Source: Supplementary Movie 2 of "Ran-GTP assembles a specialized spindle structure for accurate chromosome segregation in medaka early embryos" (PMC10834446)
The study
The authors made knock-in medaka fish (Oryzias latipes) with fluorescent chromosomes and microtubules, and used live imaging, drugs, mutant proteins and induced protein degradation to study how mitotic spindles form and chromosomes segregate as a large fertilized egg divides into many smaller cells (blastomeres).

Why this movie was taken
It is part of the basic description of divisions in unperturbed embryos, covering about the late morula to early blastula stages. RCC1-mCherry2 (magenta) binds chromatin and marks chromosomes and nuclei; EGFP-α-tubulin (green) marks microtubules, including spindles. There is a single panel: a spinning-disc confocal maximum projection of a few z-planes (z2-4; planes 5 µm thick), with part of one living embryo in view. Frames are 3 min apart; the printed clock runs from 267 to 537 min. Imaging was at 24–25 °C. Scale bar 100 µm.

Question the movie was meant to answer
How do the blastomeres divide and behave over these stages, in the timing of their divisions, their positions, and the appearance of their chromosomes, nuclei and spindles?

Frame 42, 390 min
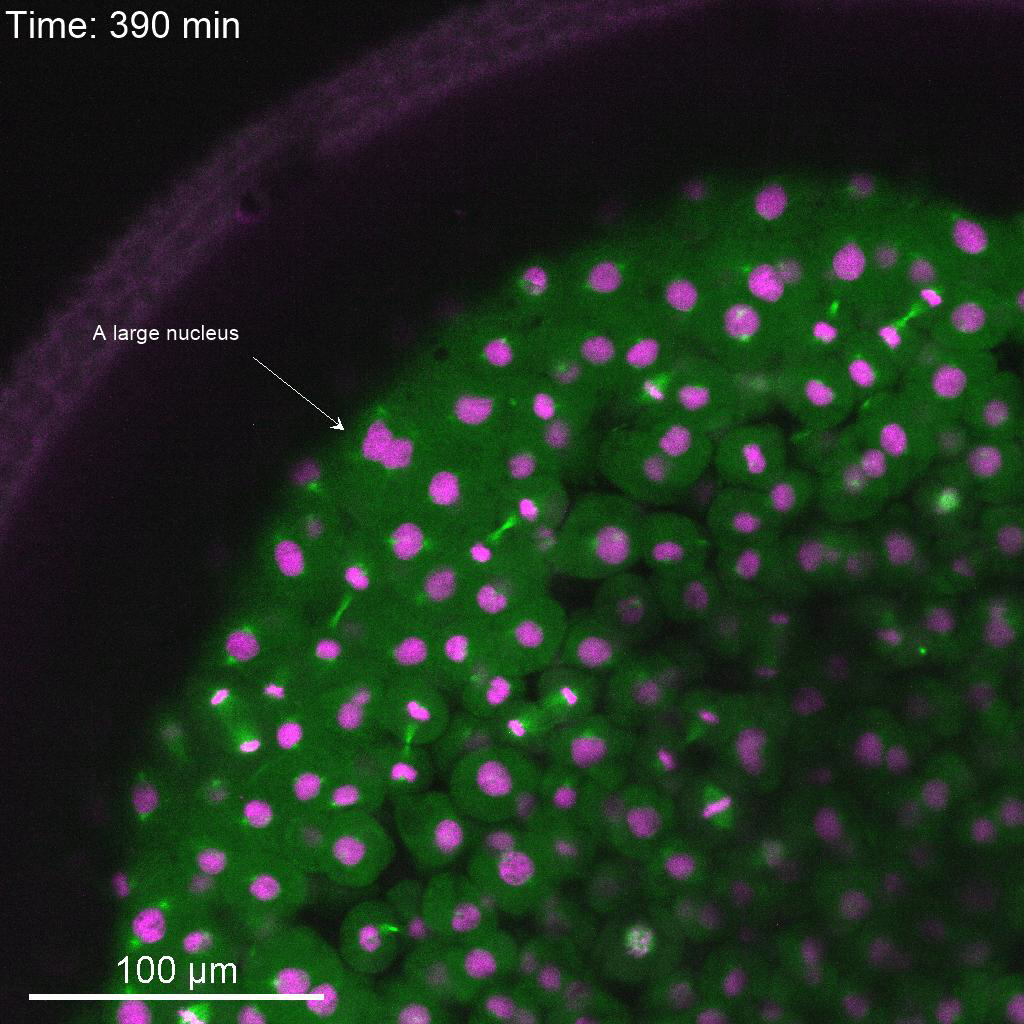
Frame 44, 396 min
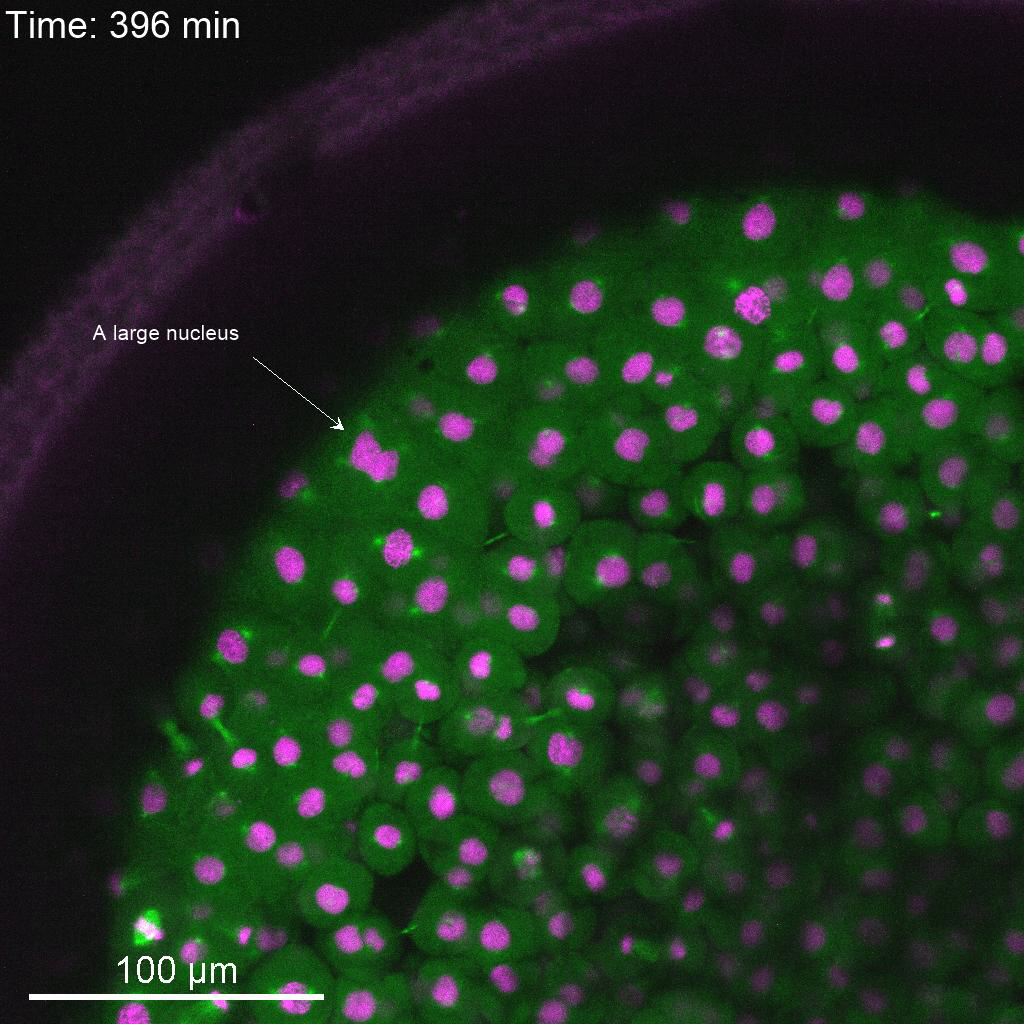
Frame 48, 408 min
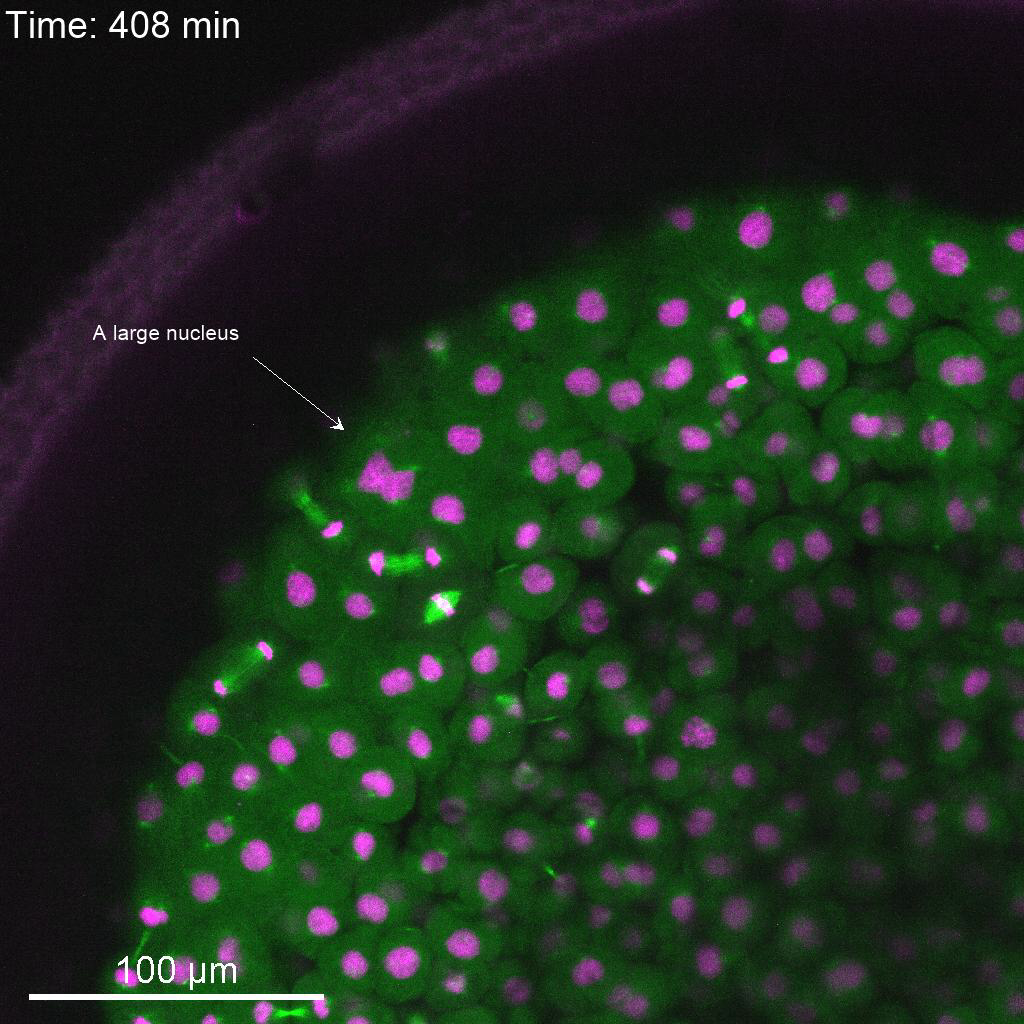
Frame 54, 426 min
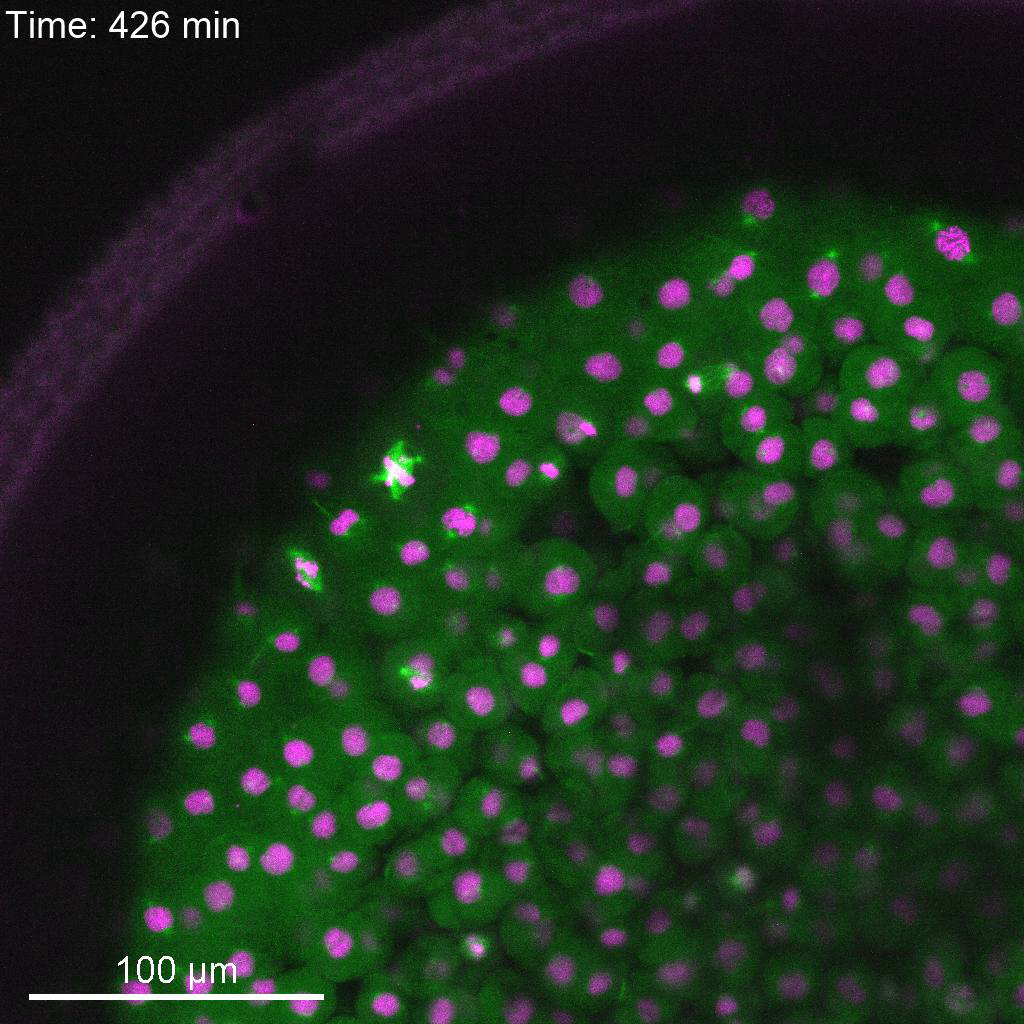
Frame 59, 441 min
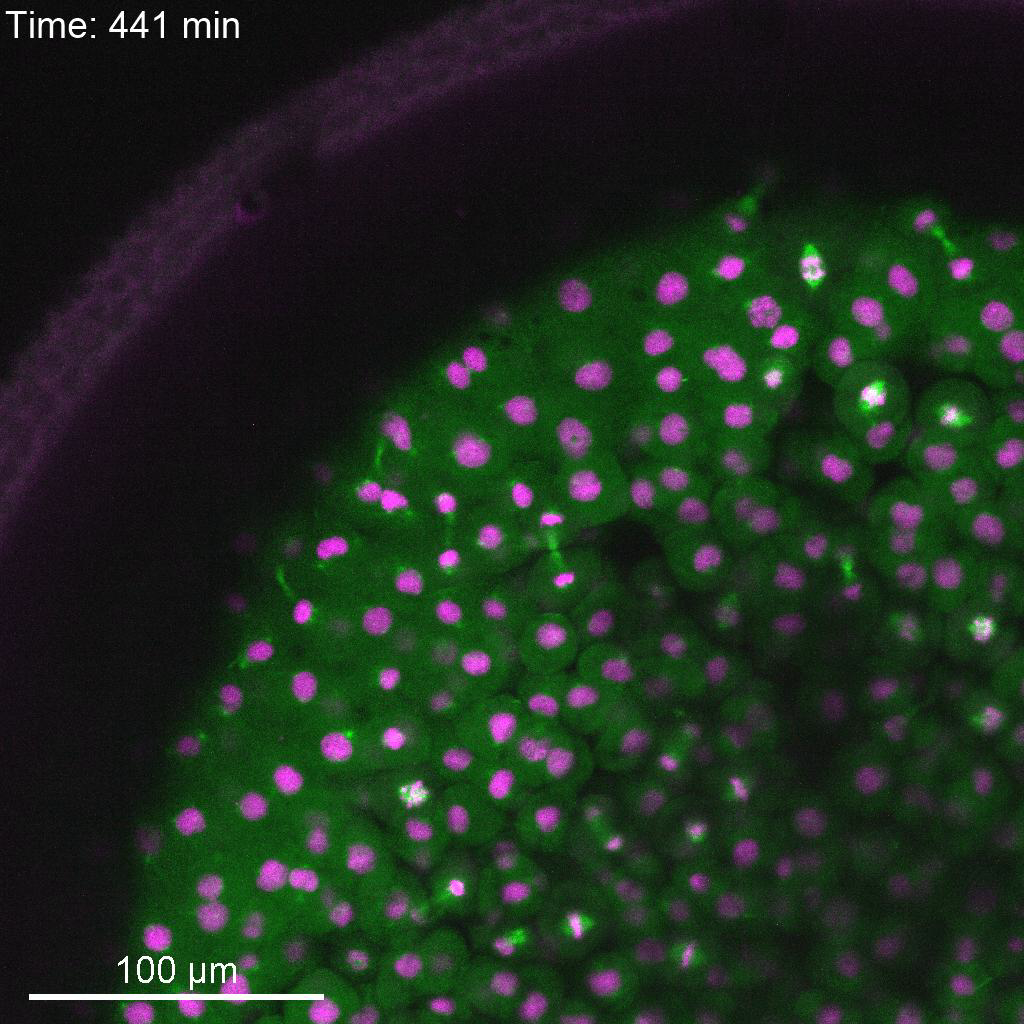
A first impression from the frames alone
A multipolar spindle enters anaphase on an ordinary schedule and yields three chromatin masses. Frames show two granular lobes ringed by several tubulin foci at about 417-420 min, a star-shaped spindle with about four or more arms and unaligned chromosomes at 426, and already separated chromatin plates with a two-part set on one side at 429. Two small adjacent nuclei and one larger opposite mass follow. Condensation to anaphase took about 9-12 min, like bipolar neighbours. Spindle checkpoints are known to be weak in early embryos of several species, so this may be a natural, drug-free example. Inference: either the checkpoint is ineffective or rapid pole clustering satisfied it. The frames do not resolve attachments. The authors' labels stop at the large nucleus, so this outcome is not annotated.

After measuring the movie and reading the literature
Fused medaka cell divides four-poled, without measurable delay
In an undisturbed medaka embryo, one cell made by the merging of two cells built a four-poled spindle and split its chromosomes into three masses within the same 9 minutes or so as its normal neighbours, an event the paper's own supplementary figure already shows.

The checkpoint claim cannot be tested in this movie. It would need visible attachments, faster imaging, a checkpoint inhibitor and more than one cell; there is one cell, sampled every 3 min.

What is seen is clear. Two neighbouring blastomeres at the embryo's edge come to share one outline, with two parallel spindles at clock 309-315 min, and the nuclei on one side then come to touch. That pair becomes the authors' 'large nucleus'. At its next mitosis it carries four bright tubulin foci. Tubulin is kept out of the chromatin until frame 52 and floods it by frame 53. The spindle is a four-armed star at frames 53-54, with branched chromatin and a small piece off the plate. By frame 55 one long plate faces two shorter ones, and three masses follow. One tubulin bundle links the upper mass to the lower pair. Chromatin is about twice that of two bipolar anaphases. I read this as a tetrapolar spindle whose poles partly paired; the pairing is inferred.

The schedule is ordinary at this resolution. The cell took 3 frames from last intact nucleus to first anaphase, as did 18 of 22 bipolar neighbours scored by the same rule. The other four scored 2, 4, 4 and 6; two of these look like tracking errors in the gallery, and eight further tracks could not be scored. The same cell's previous two-spindle mitosis also took 3 frames. The paper's control values are about 9-10 min.

This does not decide between a weak checkpoint and one quickly satisfied. The authors' own blastula delay after RCC1 loss averages about 2 min, below what one cell can show here. They find that 4-cell embryos ignore nocodazole and suggest that the checkpoint works at least by the blastula stage; zebrafish gain it at the mid-blastula transition. This cell divides near that change.

The event is not new. Supplementary Fig. 2d prints the same star spindle and three masses, at 393 and 399 on a clock 33 min behind the movie's, without naming multipolarity. Multipolar mitosis of multinucleate cells is known in zebrafish rab25 mutants, and multipolar cancer-cell mitoses also reach anaphase, after a delay. None of the four other movies shows an unperturbed embryo at this stage. What remains is a small unreported timing comparison in one cell.

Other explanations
(1) Checkpoint weak or absent, about 50%. For: X/Y-shaped chromatin and an off-plate fragment one frame before anaphase; no measurable delay. Against: the authors infer checkpoint function at least by the blastula stage (their degrader was added at 8 hpi, probably later than this cell). (2) Working checkpoint quickly satisfied by pole pairing, or a delay too short to resolve, about 50%. For: nearly bipolar anaphase with no gross bridge at frame 56; the paper's own RCC1-depletion delay averages only 12.3 against 10.2 min. Against: as for (1). The movie does not separate (1) and (2). (3) Separate cells overlapping in projection, under 5%: one lineage, one merged spindle, one midbody. (4) Two adjacent bipolar spindles, about 10%: that was the arrangement one division earlier, but frames 53-55 show one joined spindle. (5) Origin by late cytokinesis failure rather than membrane fusion: not settled here; Supplementary Fig. 2d argues that two separated daughters fused.

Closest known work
Nearest: PMC10834446 (source, opened): same cell, spindle and three masses printed; its timing against neighbours is not given in what I read, and that comparison is all that is left. Nearest outside paper: PMC8034978 (opened, passages): zebrafish rab25 mutant surface cells become multinucleate through failed abscission and keep dividing, with multipolar mitosis and fusing spindles; differs in being mutant and later, with no NEBD-to-anaphase comparison in the passages read. PMC4351100 (opened, passages): zebrafish cleavage has no mitotic delay in nocodazole and gains the checkpoint at the mid-blastula transition; drug-based, not multipolar. PMC7290841 (opened, passages): fish, frog, ascidian and amphioxus cleavage lacks a checkpoint delay without microtubules. PMC2289843 (opened, passages): multipolar mitoses in cancer and transformed lines reach anaphase despite MAD2 foci, and a tetrapolar metaphase gave three nuclei, but metaphase was prolonged. PMC6811537, PMC2719800, PMC3208627, PMC11287020: abstracts only (tetraploid blastomeres, pole clustering).

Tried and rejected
Projection overlap (rejected by lineage). Repeated or spliced frames (none). Clearly asynchronous NEBD of the two lobes (texture differs, but the joint tubulin ratio jumps within one interval). A second multipolar case, rim cell near (570,269), frames 65-69: a tilted bipolar division. Exact ploidy of each mass: rejected because of saturation and shallow depth. My earlier by-eye count of neighbours was replaced by the automatic score, which is less uniform (18 of 22, eight tracks unscored). Length of the preceding interphase was not tested.

